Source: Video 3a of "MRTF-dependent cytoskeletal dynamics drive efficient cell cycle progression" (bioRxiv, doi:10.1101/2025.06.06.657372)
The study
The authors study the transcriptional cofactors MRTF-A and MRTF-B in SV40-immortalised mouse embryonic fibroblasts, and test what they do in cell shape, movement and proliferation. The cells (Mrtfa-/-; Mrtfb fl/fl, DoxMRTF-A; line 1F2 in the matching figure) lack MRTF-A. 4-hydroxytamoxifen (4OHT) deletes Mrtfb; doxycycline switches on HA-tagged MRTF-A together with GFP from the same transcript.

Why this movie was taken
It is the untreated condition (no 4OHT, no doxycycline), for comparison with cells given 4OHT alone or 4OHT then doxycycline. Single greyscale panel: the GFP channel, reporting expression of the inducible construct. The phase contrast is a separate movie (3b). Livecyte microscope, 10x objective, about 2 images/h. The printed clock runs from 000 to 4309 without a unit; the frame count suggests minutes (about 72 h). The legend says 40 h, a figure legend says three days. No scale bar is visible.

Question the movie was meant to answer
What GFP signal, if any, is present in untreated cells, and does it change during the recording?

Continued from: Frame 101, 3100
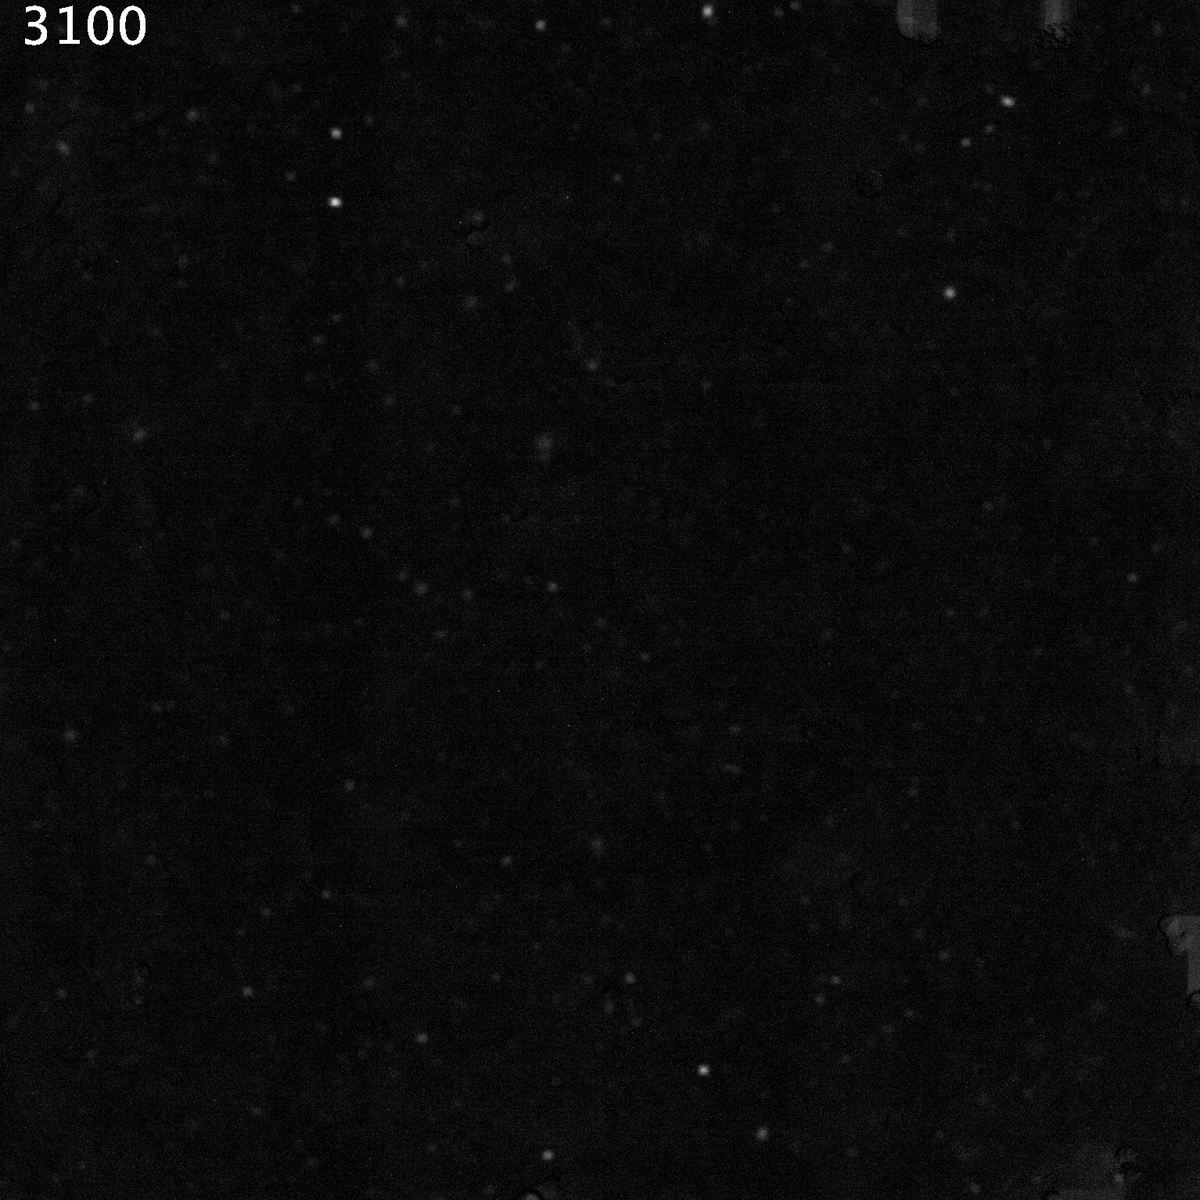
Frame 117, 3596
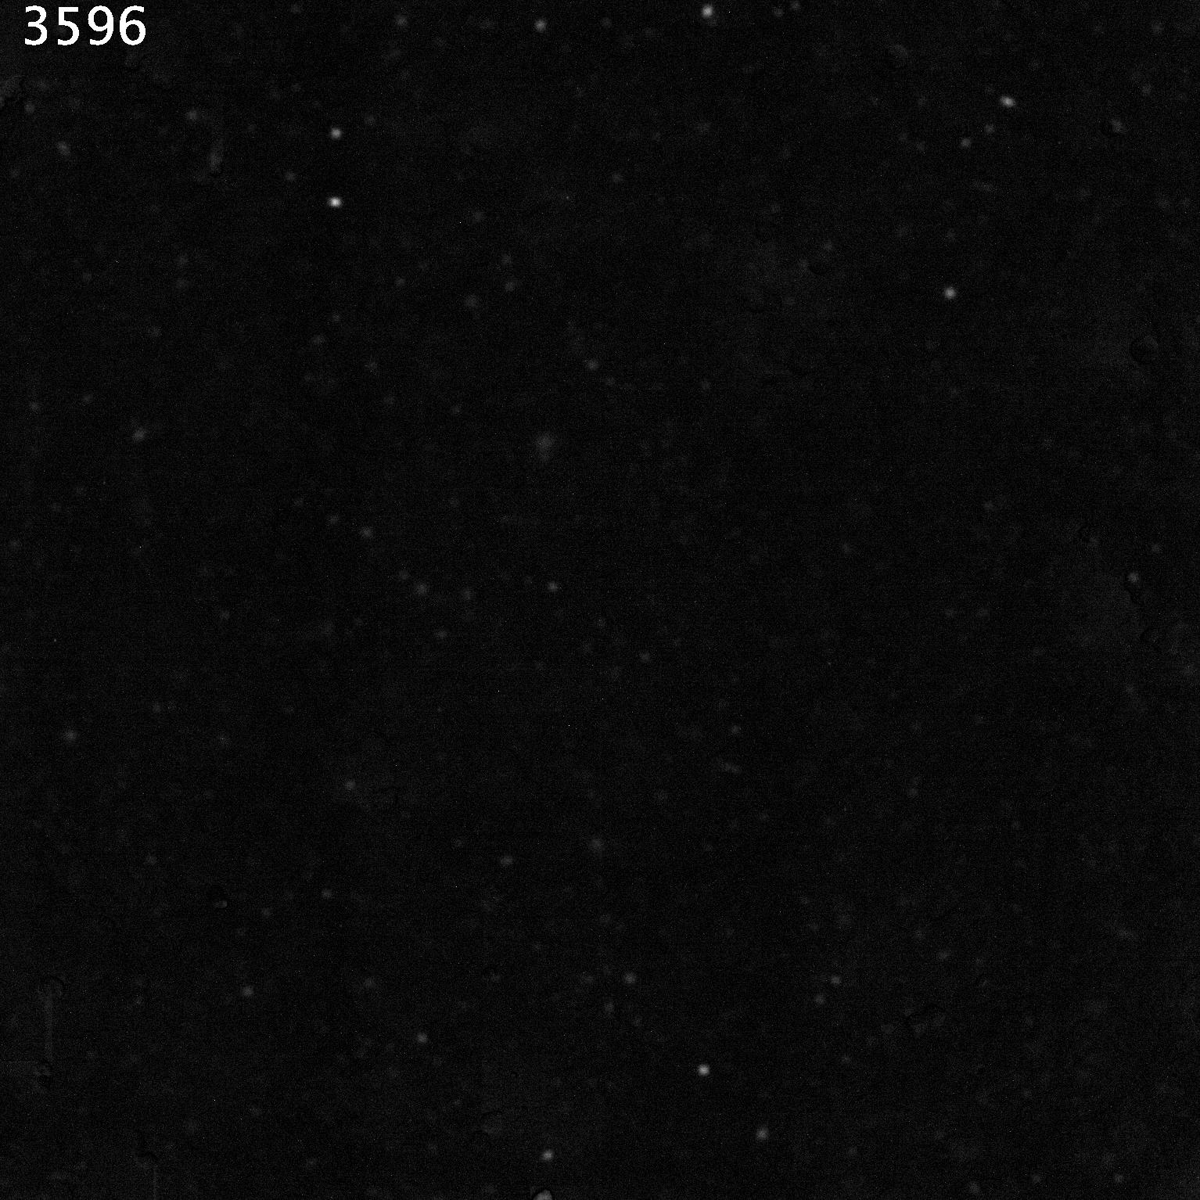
The fibroblasts keep the inducible construct silent at about 60 hours while they pack into a nearly closed layer. No cell body fills with GFP. Phase contrast shows at least forty cells rounding and splitting in this interval, and spread cells now cover about half of the area, against a few percent at the start. If every cell leaked weakly, covered areas should be brighter than gaps; they differ by less than half a grey level, against about twenty in the doxycycline-treated culture. Background correction could hide a rise shared by the whole field, but not this contrast at earlier, sparser times. The fixed spots have dimmed by about a third, so overall brightness alone could not show a slow rise.

The border glows of the last time point are gone at the end. A corner glow appeared, faded and returned, over a rounded cell in phase contrast. Right-angled and upright bars briefly joined rounded bodies farther in. Two bodies near one edge are joined by a straight upright line, but they are a smooth round cell and a separate pair, so the line is not a bridge between daughters.

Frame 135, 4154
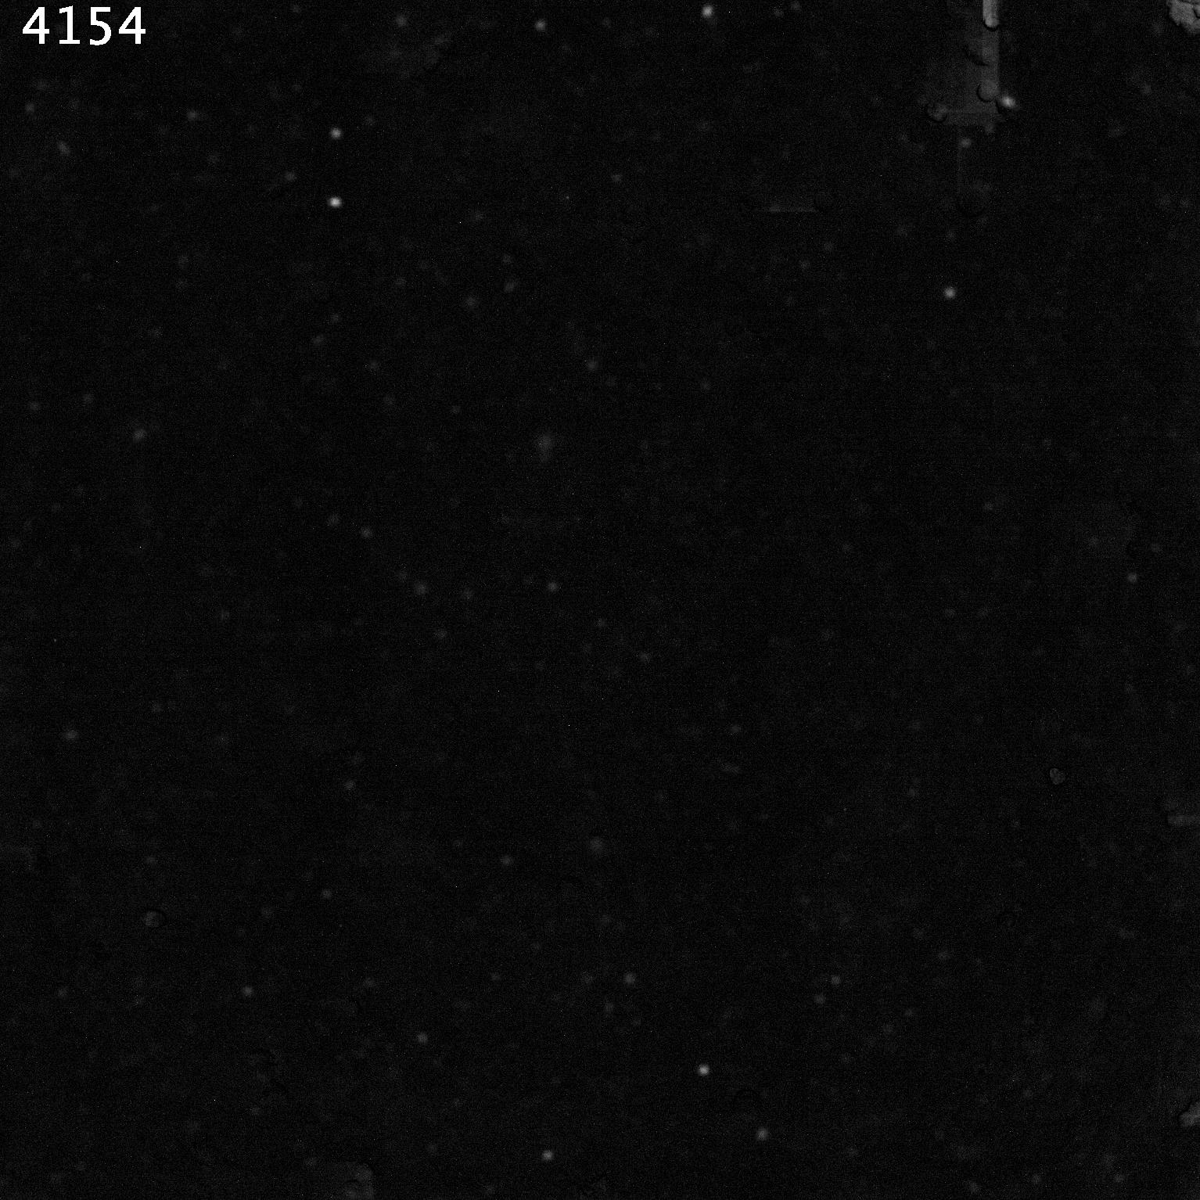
The fibroblasts still keep the inducible construct silent at about 69 hours: no spread cell fills with GFP. The largest new glow, at the field border, was absent an hour and a half earlier. It joins several rounded bodies with straight, right-angled bars and fills the space between them. Phase contrast shows rounded cells and a splitting pair around a small bare gap in the layer, so much of this glow lies where there is no cell, and processing explains it better than promoter activity.

One unlabelled rounded body can be followed for at least six hours. It creeps mostly one way past the fixed spots and shrinks from a wide ring to a compact, irregular body. Phase contrast shows a granular, fragmented body on the cell layer, with scattered fragments early on, and no daughters. Normal mitosis is over within about an hour here, so this is most probably a dying cell moved along by its neighbours. Its interior is paler than the surroundings but rises and falls without a trend, so refraction or autofluorescence is likelier than GFP switching on.

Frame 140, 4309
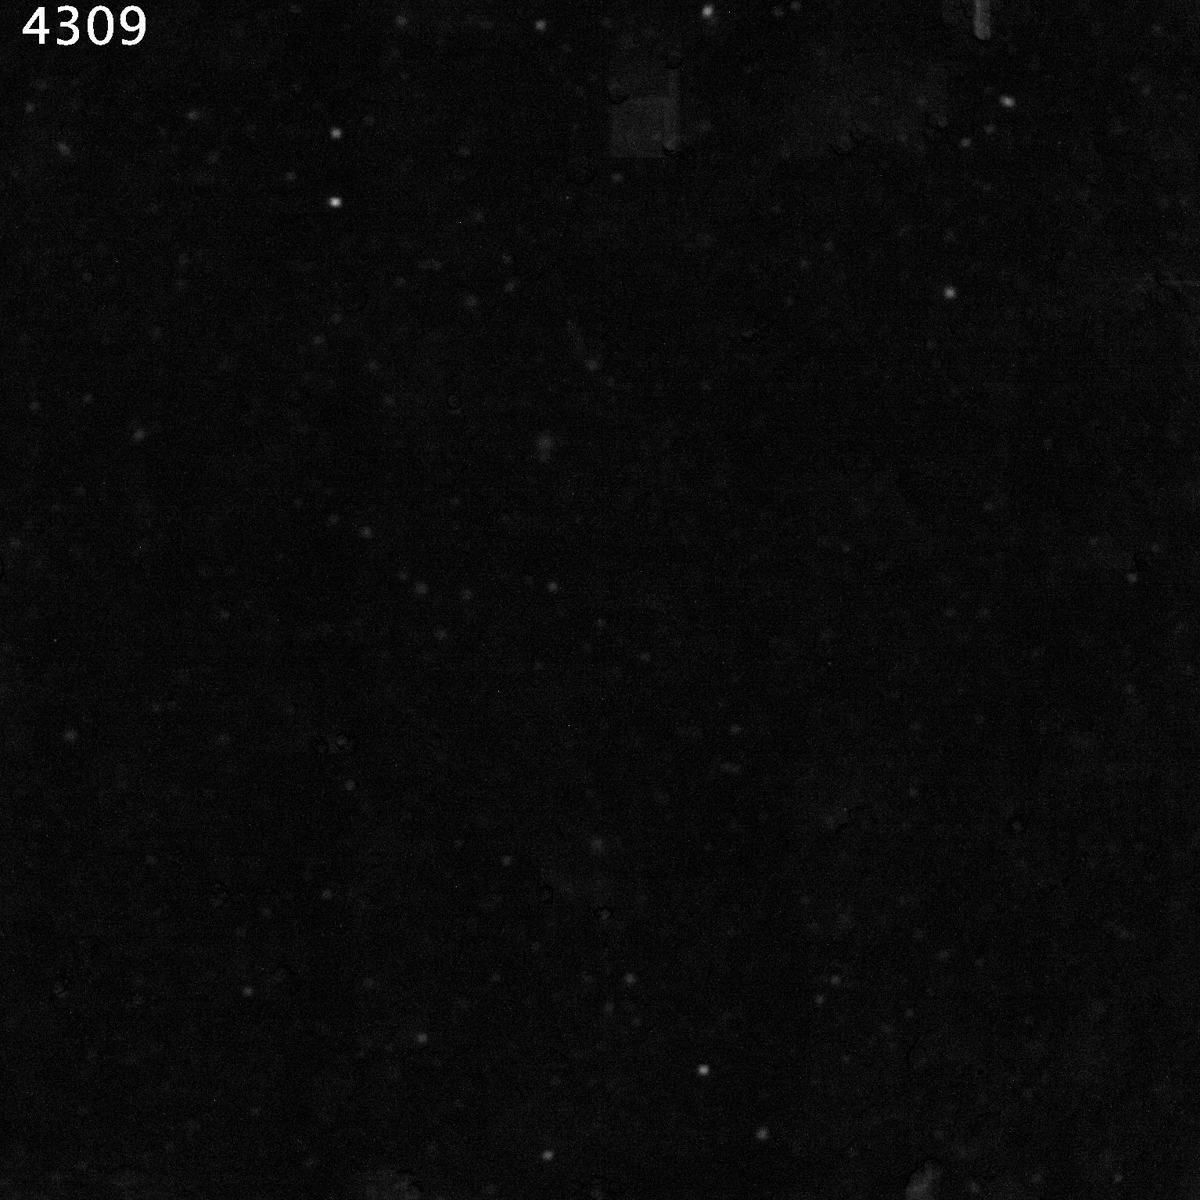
The fibroblasts keep the inducible construct silent to the end, about 72 hours by the clock, and no cell body fills with GFP. The fixed spots stay in place but have lost about 40% of their brightness since the start. The same spots fade equally in the other two cultures, so this is a shared loss of illumination or sensitivity, and their behaviour cannot rule out a small rise. Cells given doxycycline still stand out clearly under the same loss, however.

Most of the large border glow collapses within about an hour, and a new square-cornered block forms beside rounded bodies within the last hour; neither behaves like stable GFP in a cell. The compact dying body creeps further, brightens inside in one image, is nearly lost in another and then appears small and dark. Such swings are too fast for stable GFP.

The untreated cells have gone from about forty scattered fibroblasts to a nearly closed layer of several hundred without detectable induction, making them a suitable dark baseline for doxycycline. Leak below detection remains possible, and MRTF-B activity is not reported here.

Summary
These fibroblasts lack MRTF-A and should retain MRTF-B because they received no 4OHT. In other work, MRTFs sense free monomeric actin and, with SRF, activate cytoskeletal genes when that pool falls (PMC4963197). The construct could restore MRTF-A, with GFP reporting its transcript, but without doxycycline its promoter should stay almost silent.

No cell inside the field filled with GFP from clock 000 to 4309 (about 72 h if minutes). The matching phase-contrast movie shows that the cells nevertheless thrived: a rough count rises from about 40 to nearly 500, and spread cells go from about 4% to 60% of the area. More than 200 round cells were seen splitting into pairs by an automatic search. The dark rings and pairs in the GFP channel are mostly such refractile mitotic cells, for example at 155, 1147 and 1178; irregular clumps that last for hours are probably dying cells. Straight-sided glows (930, 1674, 2852, 4309) form beside rounded cells, often over bare gaps, and vanish when the cells respread, so they are probably processing effects. The small fixed spots appear in the same pattern in all three cultures checked and belong to the imaging system, not to cells.

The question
Untreated cells show no GFP signal that I can assign to the construct, and none develops. In sampled frames, areas covered by cells differ from gaps by at most about 0.4 grey levels, with no trend, whereas the doxycycline-treated cells rise from about 6 h and reach about 20 by 17 h. Average leak is therefore probably no more than a few percent of the induced level. The limit is not absolute: the fixed spots dim by about 40% over the recording, equally in the other cultures, so absolute brightness cannot be compared over time, a uniform rise could be removed by background correction, and a rare leaky cell at the border (2015, 2852) cannot be fully excluded.

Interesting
1. Most rounded bodies that appear and vanish within an hour are mitoses. I am confident for those that become equal pairs and respread in phase contrast. The rate per cell cannot be read from the GFP channel, where visibility of outlines varies (an apparent doubling at 2852 is absent in phase contrast). A nuclear marker would give division times with and without MRTF-B.

2. Some rounded bodies do not respread. One cluster near 3000 stays together for over four hours, and a late body creeps over the layer for at least six hours, granular and shrinking. Dying cells are the likeliest reading; failed mitosis is possible. Caspase and chromatin dyes could decide.

3. The glows beside rounded cells mimic expression, especially where a mitotic cell touches the border. Probably strong refraction upsets the background correction. Confidence that they are not GFP is high inside the field, moderate at the border. Uncorrected images of the same cells, or cells without the construct, would test this.

